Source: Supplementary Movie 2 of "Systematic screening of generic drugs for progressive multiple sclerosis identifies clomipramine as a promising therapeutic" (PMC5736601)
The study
The authors screen generic, orally available drugs in cell assays that model features of progressive multiple sclerosis, including exposure of cultured human neurons to iron, and then test a selected drug further in culture and in mice.

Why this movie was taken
It follows live neuron-enriched cultures from human fetal brain under different treatments. The conditions listed are untreated control, 50 µM FeSO4 (iron), and 2 µM clomipramine (an antidepressant) given 1 h before 50 µM FeSO4. Hoechst 33342 enters live cells and marks nuclei (shown in cyan). Propidium iodide (red) enters only cells whose plasma membrane is compromised. Colours are pseudocolours. Wide-field automated imaging, 10x objective, every 30 min for 6.5 h. The description names panels a to c, but the frames seen show one field at a time, so the conditions probably play one after another, with a text label such as "Clomipramine + FeSO4"; the exact order is not certain. No clock or scale bar is visible in the frames seen.

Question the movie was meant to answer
Does the number of propidium iodide-positive cells change over time, and does it differ between the conditions?

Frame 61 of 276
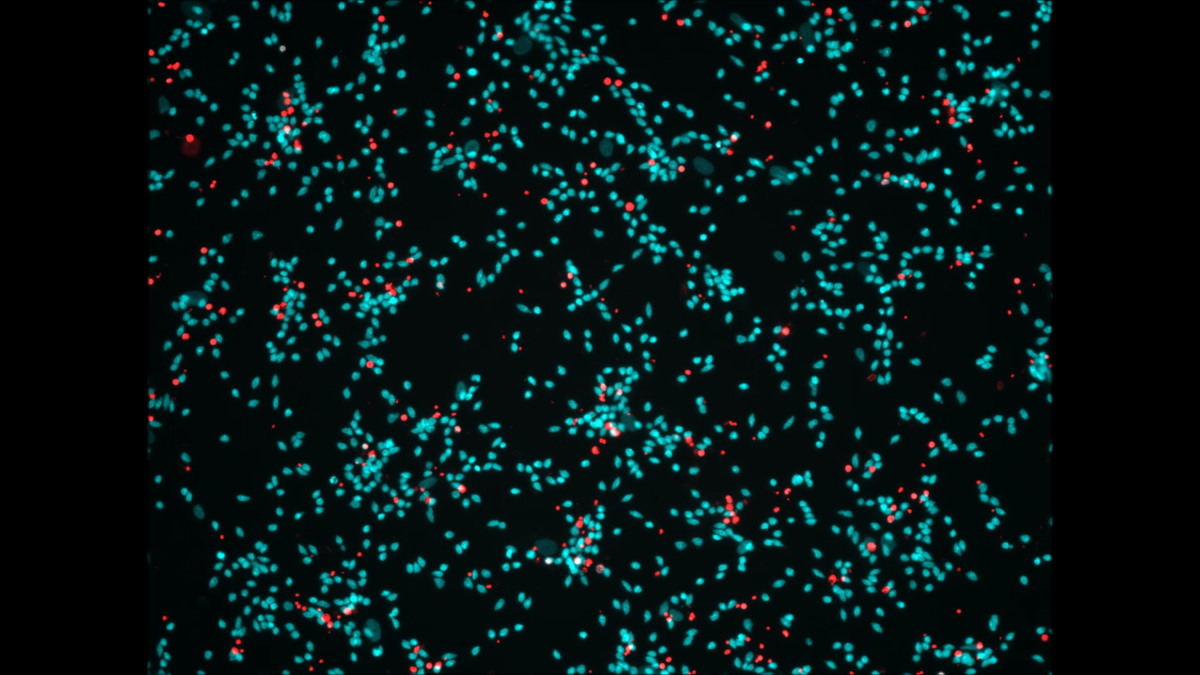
These are live human fetal brain cells in a neuron-enriched culture, and most are keeping their plasma membranes sealed: most nuclei carry Hoechst alone and exclude propidium iodide. The small, bright, oval nuclei, gathered in loose clusters and short chains, are probably neurons. The few large, faint nuclei, with more dispersed chromatin, are probably astrocytes or other remaining non-neuronal cells.

A healthy neuron spends ATP on ion pumping and membrane upkeep, and it stores iron safely in ferritin. Excess ferrous iron can react with peroxide to form hydroxyl radicals, which oxidise membrane lipids until the membrane fails. Propidium iodide then reaches the DNA, so it reports this late step rather than the earlier injury. The experiment asks whether iron pushes more cells past that point and whether clomipramine, given first, holds them back.

A minority has already crossed it. Propidium iodide marks small, round, compact nuclei, a shape that fits chromatin condensation in dying cells, along with smaller specks that are probably nuclear fragments. Some nuclei hold both dyes. The dead cells are scattered through the culture, many in or beside clusters, with no single focus of injury. Dissociation and culture stress could account for some of them, and because this frame carries no treatment label, I cannot yet attribute them to iron.

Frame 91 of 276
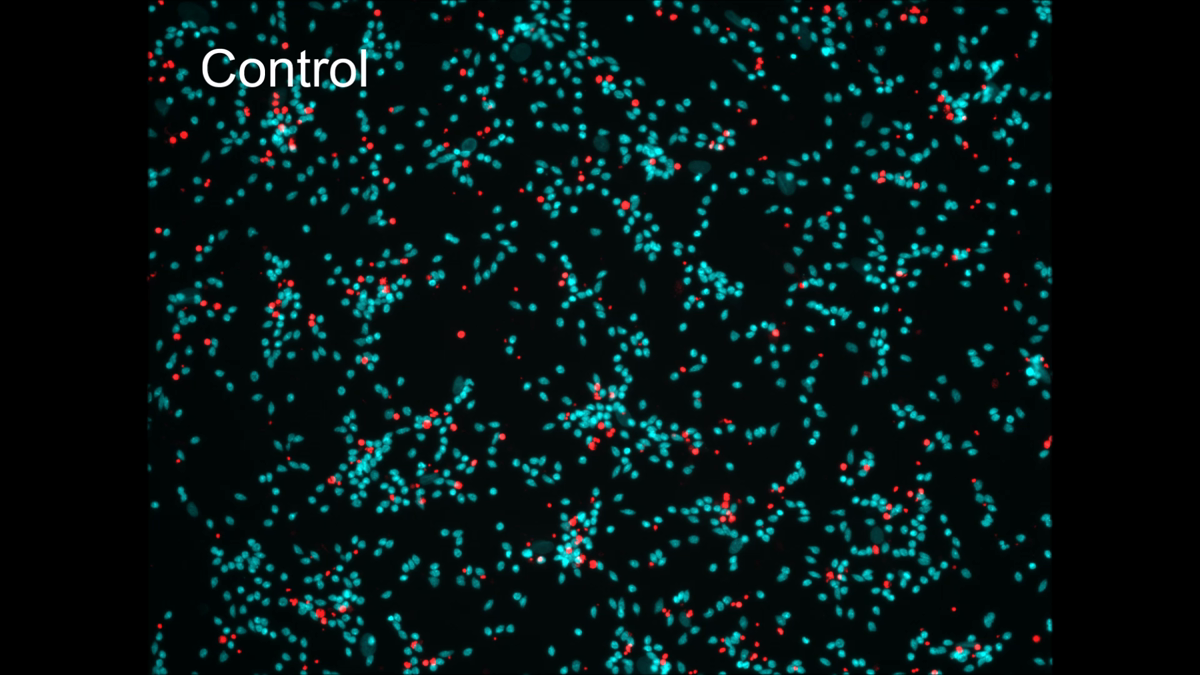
These neurons are untreated, as the "Control" label now shows, so the deaths here are the culture's baseline and owe nothing to added iron. Attrition is slow: over five 30-min steps, at most about 15 of roughly 1,000 sealed nuclei become propidium iodide-positive, the cell clusters persist, and no wave of death appears.

One isolated cell in the large cell-poor gap left of centre does die. Its small nucleus carries only Hoechst at first, and that signal climbs steadily for about 2 h, by roughly half at its brightest point. Chromatin condensing, or Hoechst entering more readily, before the membrane fails would fit this slow rise. Propidium iodide then fills the nucleus between one image and the next, so loading finishes within 30 min but need not be instantaneous. The Hoechst signal falls to about a quarter at the same moment, probably because propidium iodide displaces or quenches it. Several nuclei that held both dyes likewise now show mainly propidium iodide.

Near the left edge, a blurred positive body beside a compact positive nucleus is replaced by a second compact nucleus. A loosely attached dead cell settling onto the culture would explain this, so it does not show that a dead cell was lost.

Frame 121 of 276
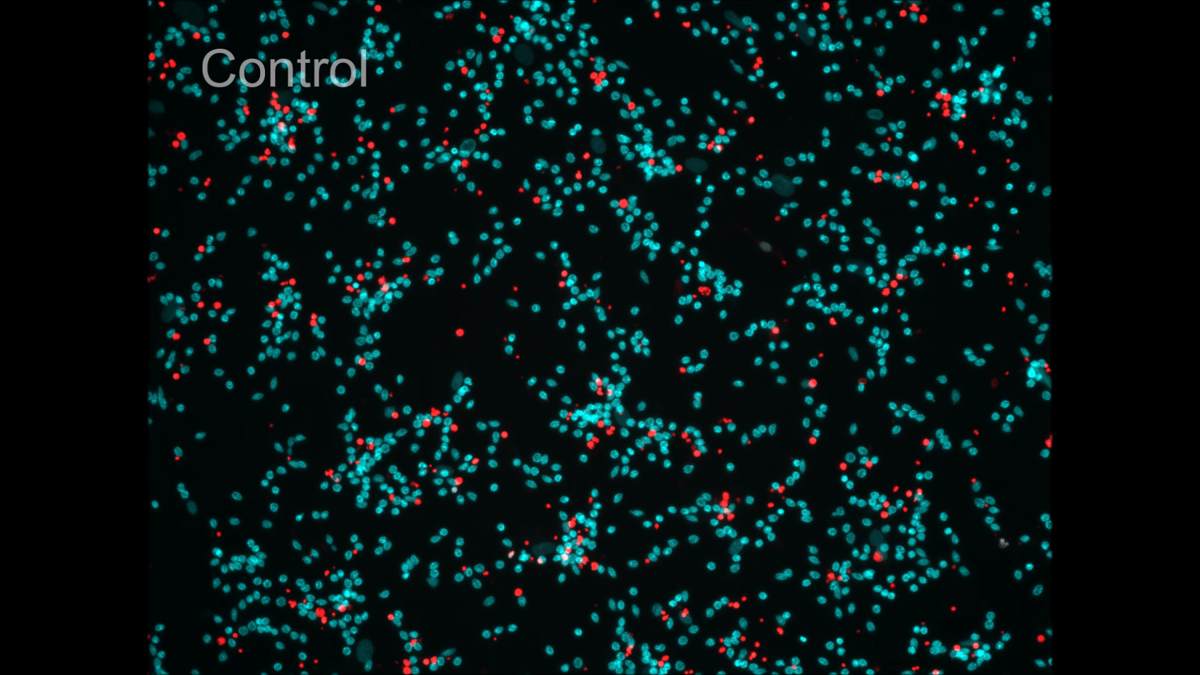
The untreated culture keeps losing scattered single cells, at most about 16 more, and most nuclei still exclude propidium iodide as the control sequence nears its end. A cell in the sparse area right of centre becomes strongly positive by mid-interval, as does another below the large lower-left cluster. Beside the cluster just right of centre, a granular, lobed positive clump appears abruptly, either a fragmenting nucleus or dead material that settled there.

One cell leaks far more slowly than these. Its nucleus is dim and oval but neuron-sized, and its propidium iodide signal climbs a little in almost every image for about 2.5 h while its Hoechst signal fades. A thin, beaded, faintly positive streak runs out from both sides of it. This is probably a bipolar cell, neuron or progenitor, whose membrane admits dye gradually, with propidium iodide binding RNA along its processes.

Hoechst-only nuclei across the field change gradually from filled ovals to rounder forms with bright rims and darker centres. Chromatin moving to the nuclear edge under shared stress, perhaps from repeated illumination, could produce this, but focus drift is equally plausible. Since these nuclei still exclude propidium iodide, the change alone does not show death.

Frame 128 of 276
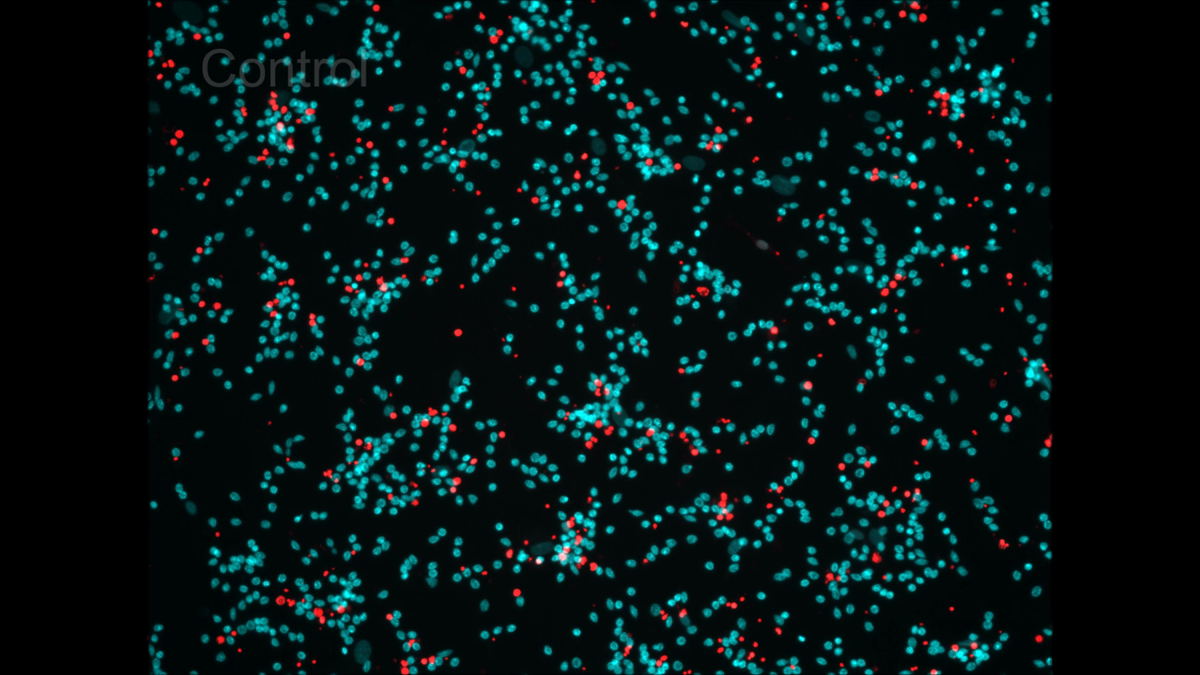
The untreated culture ends its sequence much as it ran: most cells still exclude propidium iodide, the clusters hold together, and no wave of death appears as the control label fades. The background deaths do continue. In one new 30-min image, at least two nuclei that carried only Hoechst become strongly positive, one in a small group near the right edge and one beside the large lower-left cluster. The second was a large pale ring beforehand and keeps that ring shape once filled with dye, so it lost its membrane barrier without first shrinking.

Other cells advance through deaths already under way. A few small nuclei that held both dyes now show mainly propidium iodide, which supports the earlier reading that dye keeps loading after the membrane leaks and probably displaces or quenches Hoechst. The dim bipolar cell gains only slightly more dye and still does not fill, as expected of a slow leak.

The rim-like pattern in intact nuclei does not clearly advance, so it still gives no evidence of widespread dying. This slow, scattered loss is the baseline for judging iron.

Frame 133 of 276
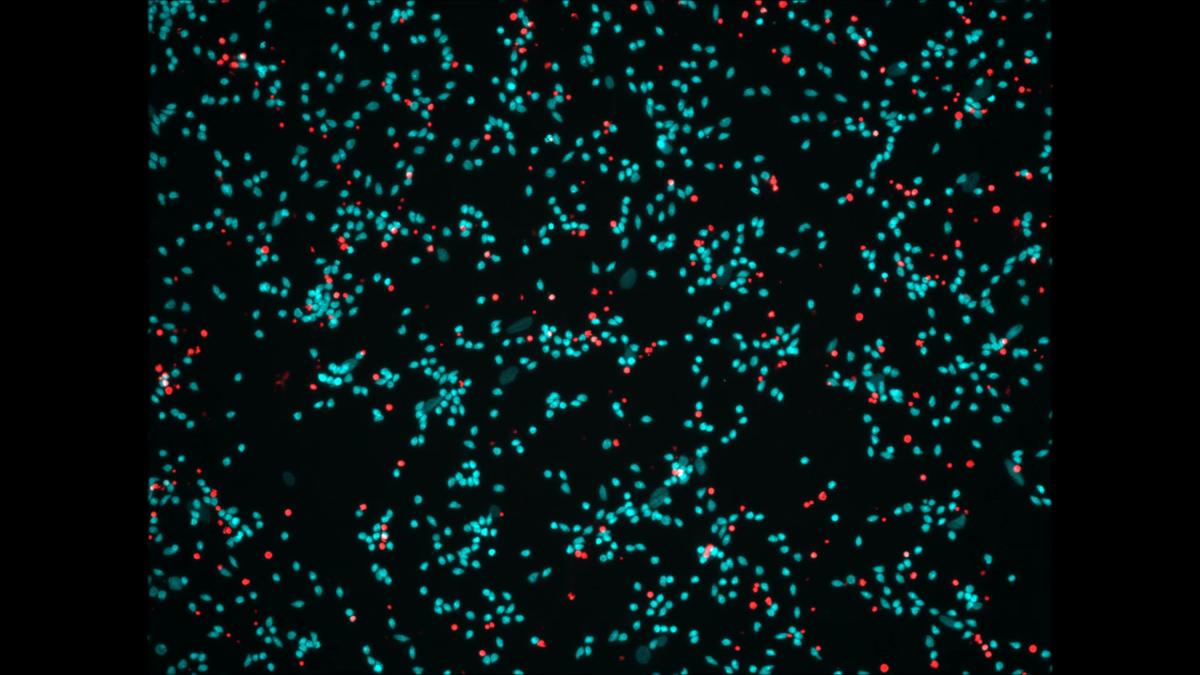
The movie leaves the untreated neurons, whose last image is simply held, and moves to a different culture. None of the clusters match, so the differences between the two fields are not responses by the same cells. No label is visible yet; this is probably one of the two iron conditions, near the start of its recording.

Most cells here keep their membranes sealed, with propidium iodide confined to scattered small nuclei, some still holding both dyes. This field nevertheless starts with more dead cells than the control did: about 18% of labelled nuclei are positive, against 13% in the control's first image and 15% in its last. If iron is present, it has not yet caused mass lysis. That would fit a lag, since iron must enter, generate radicals and exhaust antioxidant defences such as glutathione before membranes fail. These deaths are therefore probably mostly inherited background, although some early iron injury cannot be excluded.

The Hoechst-only nuclei are bright, filled ovals, without the late control's rims. This fits the rims developing during imaging, but cannot separate stress from focus drift. The large, faint, probably non-neuronal nuclei remain mostly propidium iodide-negative.

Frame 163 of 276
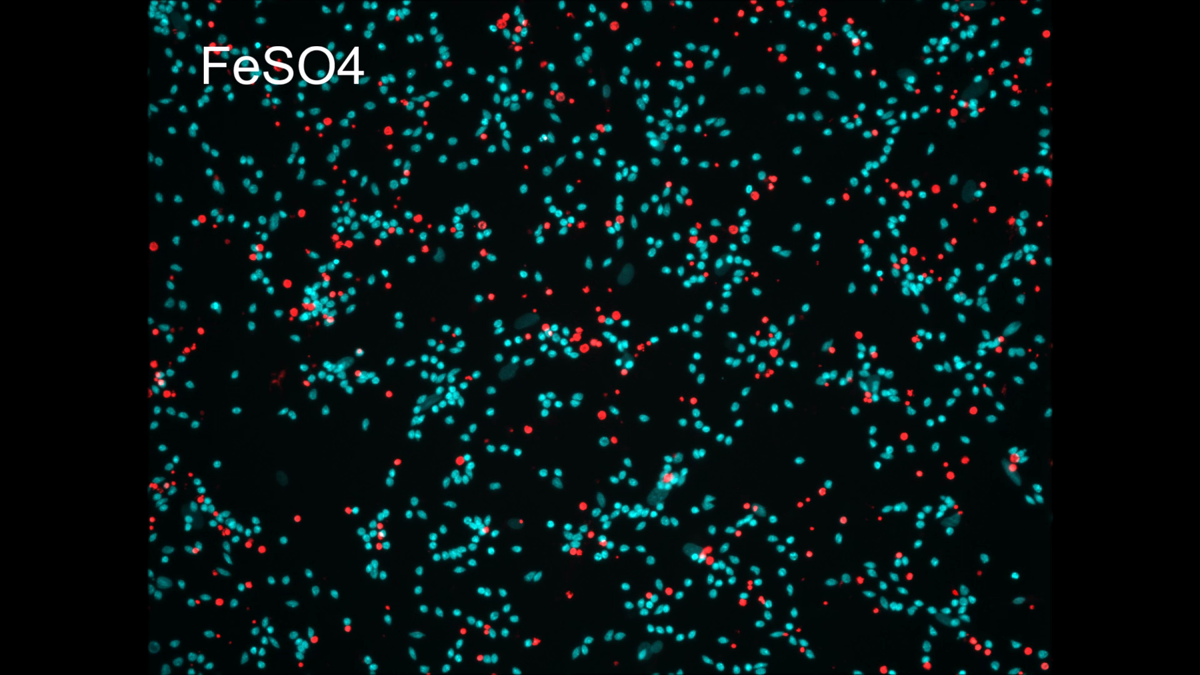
Iron-treated neurons are now losing membrane integrity faster than the untreated culture did, and the "FeSO4" label confirms that this is iron alone. After a quiet first step, propidium iodide enters about 55 new nuclei over 2.5 h, against at most 15 in the control's same stretch. The deaths are scattered from early on: the central chain and a site near the top fail first, then cells beside the compact left cluster, near the top and at several other sites, with more following singly. The staggered pattern suggests that each cell fails when its own antioxidant reserve runs out, probably through lipid peroxidation.

Most newly positive nuclei are as large and round as living ones, unlike the small, condensed ones inherited from the start. Their cells probably lost the membrane barrier without first condensing, which fits necrosis-like or ferroptotic death. Fresh deaths in the control are often full-sized too, however, so size does not identify an iron-specific pathway. One small nucleus at the right end of the upper-left chain first becomes a pale Hoechst ring, then takes up propidium iodide, so for this cell at least, rim formation preceded leakage.

Most nuclei still exclude the dye. The large, faint, probably astrocytic nuclei also remain largely negative; in other cultures, astrocytes resist iron through stronger glutathione and ferritin defences.

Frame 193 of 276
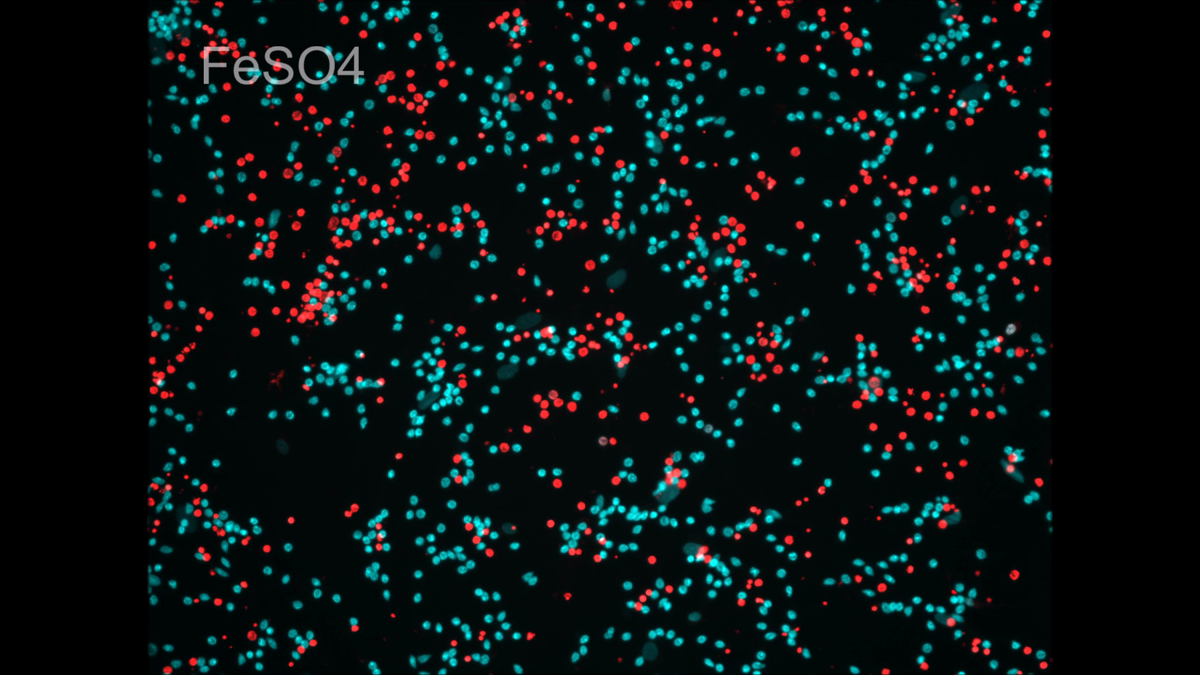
Iron is now killing neurons in a wave, far beyond the control's slow attrition. Losses build from the first step rather than after a pause: new deaths per 30 min run roughly 22, 31, 35, 44, then 24, so the rate peaks near the end of the interval and then eases. The share of propidium iodide-positive nuclei rises from about 22% to 37%, and in the upper-left region they come to outnumber sealed ones, while the lower central region loses few. A delay followed by a mounting rate would fit lipid peroxidation, which feeds itself once glutathione-dependent repair is overwhelmed.

Neighbours often fail together, about twice as often as local cell density alone predicts. The compact cluster at left fills progressively from its lower-left side. In a small group below the central chain, two cells turn positive first, three more follow together about an hour later, and another then starts to leak. Damage may therefore pass between touching cells, as in ferroptotic waves elsewhere. Those waves travel at about 5.5 µm per minute in a human cell line (PMC11639682), which would cross such a group within one imaging step, so this slower, incomplete spread could equally reflect shared local iron or shared vulnerability. The cluster just below stays mostly sealed.

Many nuclei round up and show pale rims, and several then take up dye. Control nuclei formed rims without mass death, so rims alone do not commit a cell. Most large, faint, probably astrocytic nuclei still exclude propidium iodide, suggesting neurons are more vulnerable.

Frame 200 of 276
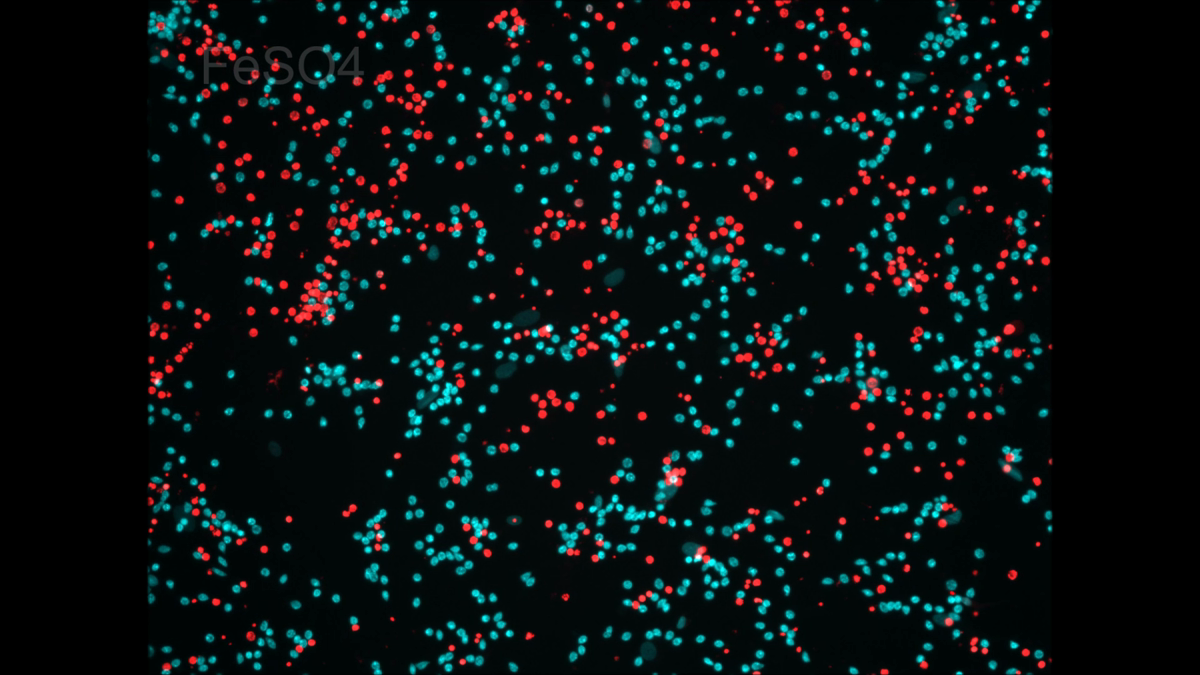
Iron keeps killing neurons as this sequence nears its end. This interval contains only one new 30-min image, yet about 21 cells become positive in it, close to the rate of the step before, so the wave has eased from its peak but has not stopped. Most of these nuclei fill with dye at full size, several keeping a ring shape, which again fits membrane failure without prior condensation.

Several nuclei show the sequence of failure. Pale, mixed nuclei near the right edge and below the central chain now carry mainly propidium iodide, while fresh mixed nuclei appear beside the compact left cluster and above the central chain. The right-edge cell also has a faint halo, perhaps dye binding RNA in its leaking cytoplasm.

Where propidium iodide coincides with a large, faint nucleus, it sits as a compact body or speck on or beside it rather than filling its outline. Overlying small dead cells or fragments therefore explain these better than failing non-neuronal cells. Most such nuclei remain negative, and many neurons are still sealed.

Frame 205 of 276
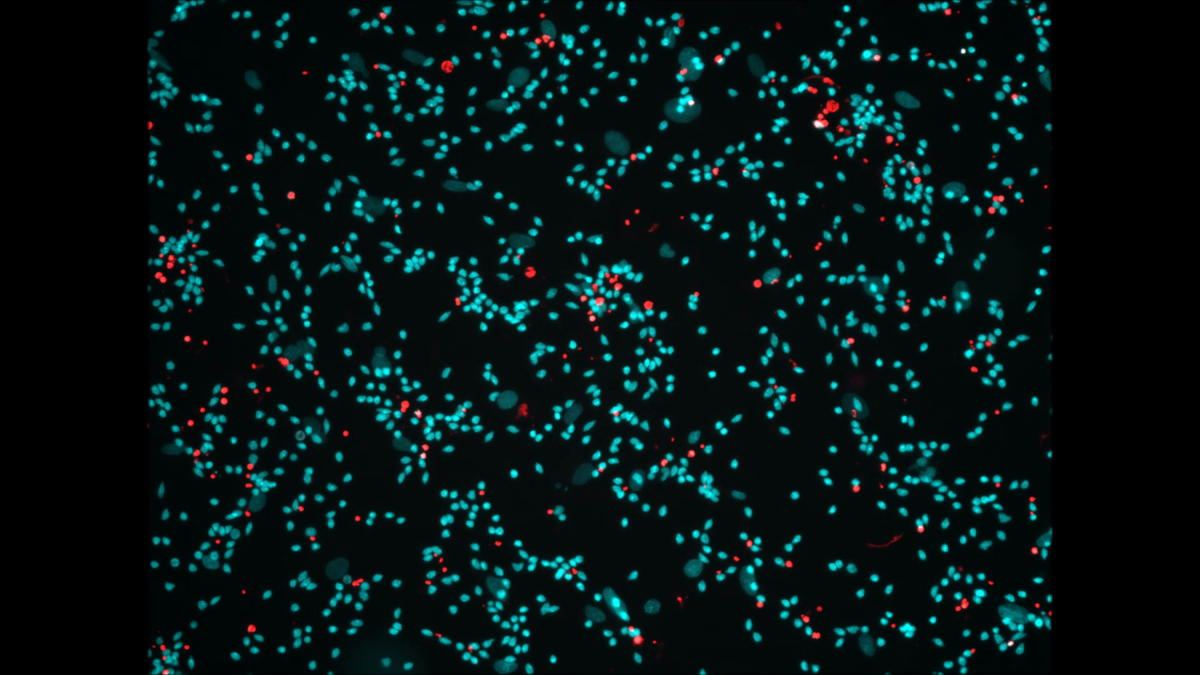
The movie leaves the iron-only neurons, whose last image is held with about 40% of labelled nuclei propidium iodide-positive and many of those still sealed round with pale rims. It then moves to a different culture, so the sudden drop in dead cells is not recovery. By elimination this is probably clomipramine plus iron near its start, though no label is visible yet.

Here most neurons are sealed, with filled, oval to spindle-shaped nuclei, and propidium iodide marks mainly small, compact nuclei and debris, probably deaths from before imaging. About 10% of labelled nuclei are positive, against 18% when the iron-only record began and 13% in the control, so this culture starts healthier. That head start is not yet evidence of protection; the test is how many sealed cells fail from here. If the drug is present, its hour of pretreatment has at least not caused widespread lysis. Clomipramine could blunt the wave by scavenging radicals or, as a lipophilic amine that collects in lysosomes, by altering iron handling there; both are guesses here. Large, faint, probably astrocytic nuclei look more numerous in this field, which could also affect neuronal survival.

